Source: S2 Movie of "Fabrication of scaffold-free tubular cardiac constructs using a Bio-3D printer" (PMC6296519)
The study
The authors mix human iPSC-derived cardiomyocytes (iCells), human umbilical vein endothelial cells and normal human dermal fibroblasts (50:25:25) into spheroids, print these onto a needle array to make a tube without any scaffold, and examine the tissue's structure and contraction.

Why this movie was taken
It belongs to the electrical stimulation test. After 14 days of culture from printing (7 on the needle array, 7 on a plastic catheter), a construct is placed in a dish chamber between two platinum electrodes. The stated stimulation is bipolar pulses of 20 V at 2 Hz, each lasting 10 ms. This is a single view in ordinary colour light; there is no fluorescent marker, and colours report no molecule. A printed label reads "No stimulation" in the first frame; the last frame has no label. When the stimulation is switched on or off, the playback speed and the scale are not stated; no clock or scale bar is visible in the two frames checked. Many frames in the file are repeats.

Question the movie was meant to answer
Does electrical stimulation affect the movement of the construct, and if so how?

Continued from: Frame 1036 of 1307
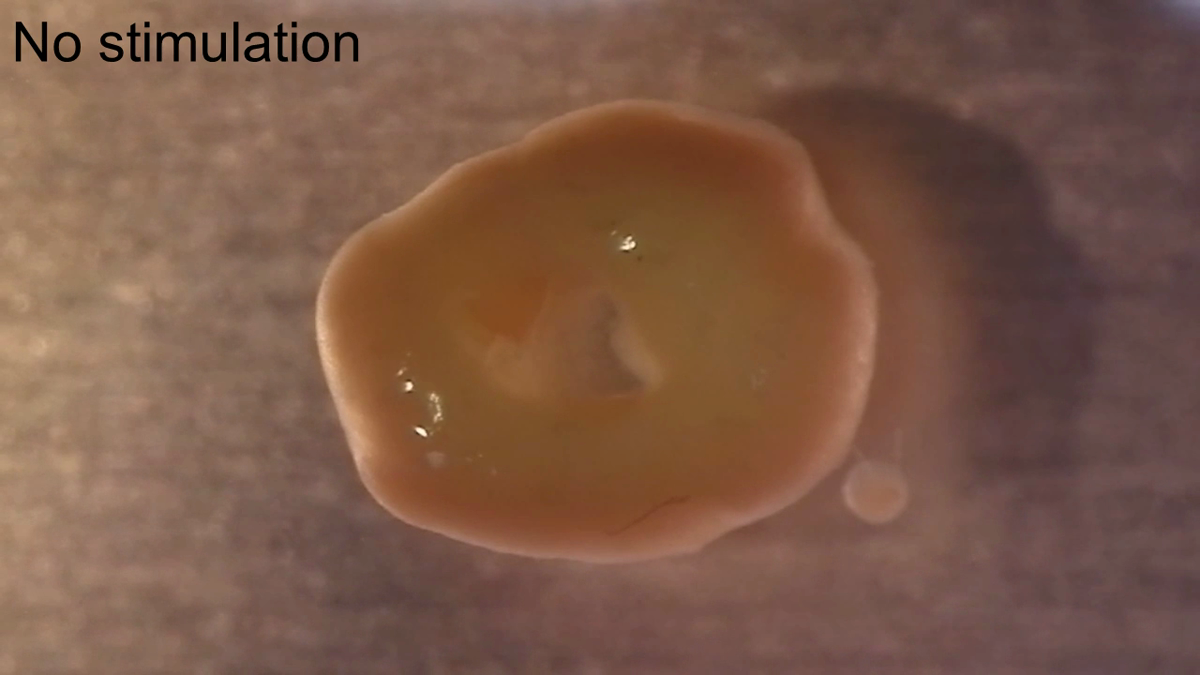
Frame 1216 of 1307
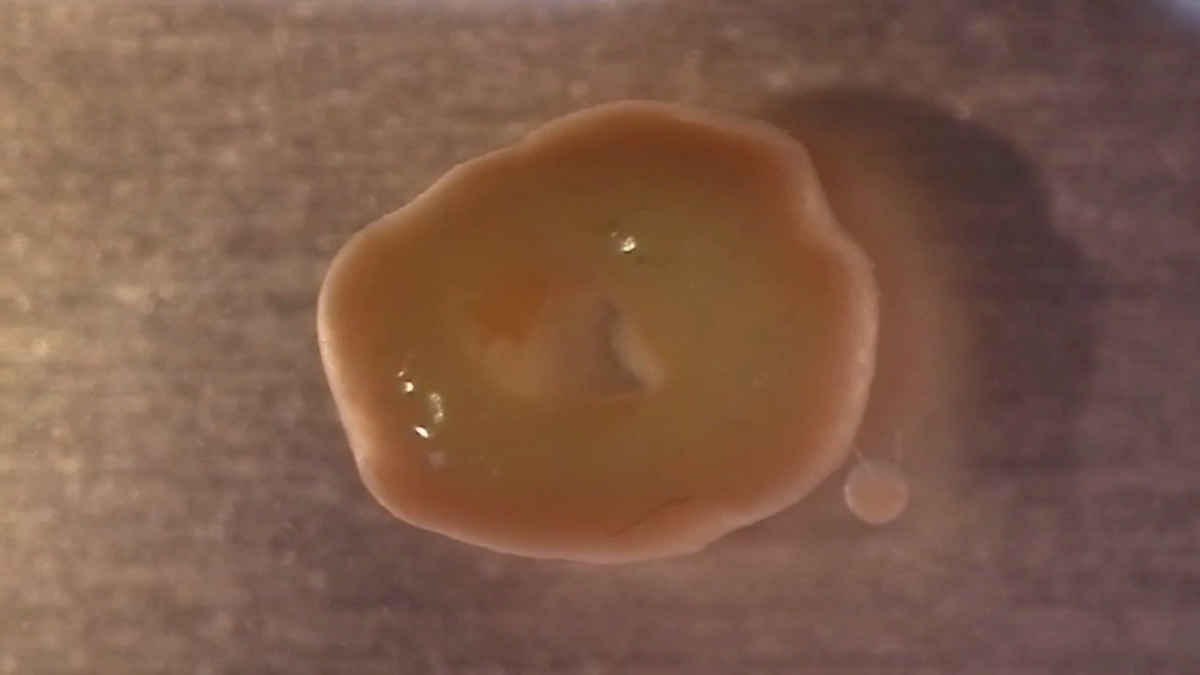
The construct has resumed spontaneous beating, but slowly, and is now resting between beats. It twitches near frame 1065, about 165 frames after the last paced beat, and again near frame 1170, about 105 frames later, against about 42 before pacing. The shortening interval suggests that the pacemaking cells are recovering from the fast drive, although two beats cannot define the course. Wearing off of overdrive suppression would look like this; the cause cannot be seen.

The first twitch after the long rest moves the wall roughly a fifth to a quarter further than an unpaced beat before stimulation, while the second is close to that earlier size. A longer pause may let more sarcoplasmic reticulum release recover and refill, which in other cardiac muscle strengthens the next beat, but this is a guess.

Both twitches recover within a few tens of frames, and the walls, patch and ball have been nearly still since, so no contracture follows. The label is absent in the last frames without any change in behaviour; its loss does not suggest renewed pacing.

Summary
The construct is fused engineered heart muscle that fires spontaneously and follows field pacing. In such tissue, depolarisation admits calcium, sarcomeres shorten, gap junctions pass excitation on, and calcium removal with matrix recoil restores rest. Each spontaneous twitch turns the ring by about one degree, shortens it by under one percent, and takes about twenty frames. The first begins at frame 1; others follow about every 42 frames until the field comes on near frame 302.

From there until about frame 900 the tissue beats every 14.95 frames, 41 times without a dropout (the first falls when a spontaneous beat was due). The second fast beat is small, then the twitch settles at two thirds to three quarters of its unpaced excursion, without fully relaxing between beats. When the field stops, the construct rests for about 165 frames, twitches near 1065 and 1170, and is quiet through 1216. No contracture remains. The rest of the file is black.

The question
Yes, stimulation changes the rhythm and the movement. The construct beats about 2.8 times faster under the field than before it, holds a regular cycle, and loses that rhythm at switch-off. Onset and loss at the label changes make capture by the pulses much the best explanation. The period equals 2 Hz at thirty frames per second; the on period then lasts twenty seconds and the spontaneous rate is about 0.7 Hz.

Pacing does not enlarge the twitch. Each excursion is smaller, mostly because an eighth to a third of the displacement remains when the next beat starts. Related bioprinted tubes also beat faster under such pulses (PMC8811174). Limits: individual pulses and playback speed are not shown, so one beat per pulse is inferred; displacement is not force; one construct is shown.

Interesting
1. Spontaneous firing is suppressed after pacing: intervals of about 165 and then 105 frames, against 42 before. Overdrive suppression through sodium loading and pump current would fit (PMC8178324). The slowing is clear, its mechanism a guess; the third interval is incomplete. Vary pacing rate and duration, record voltage, and test partial pump block.

2. Twitch size follows the preceding rest: smallest just after the field comes on, and a fifth to a quarter above the earlier size after the longest pause. Recovery of sarcoplasmic reticulum release, with incomplete relaxation at 2 Hz, could explain it; matrix recoil may add to it. Confidence is moderate for the pattern and low for the cause. Measure calcium and force together at several rates, with and without ryanodine.

3. In spontaneous beats the far wall leads the opposite wall by about one frame and the wall nearest the ball by about one and a half; this order is lost under pacing. Spread from a pacemaker region, replaced by near-simultaneous field excitation, would fit, but uneven mechanics could too. The lags are shorter than the sampling step, so confidence is low. Optical voltage mapping, with and without a gap-junction blocker, would distinguish these.

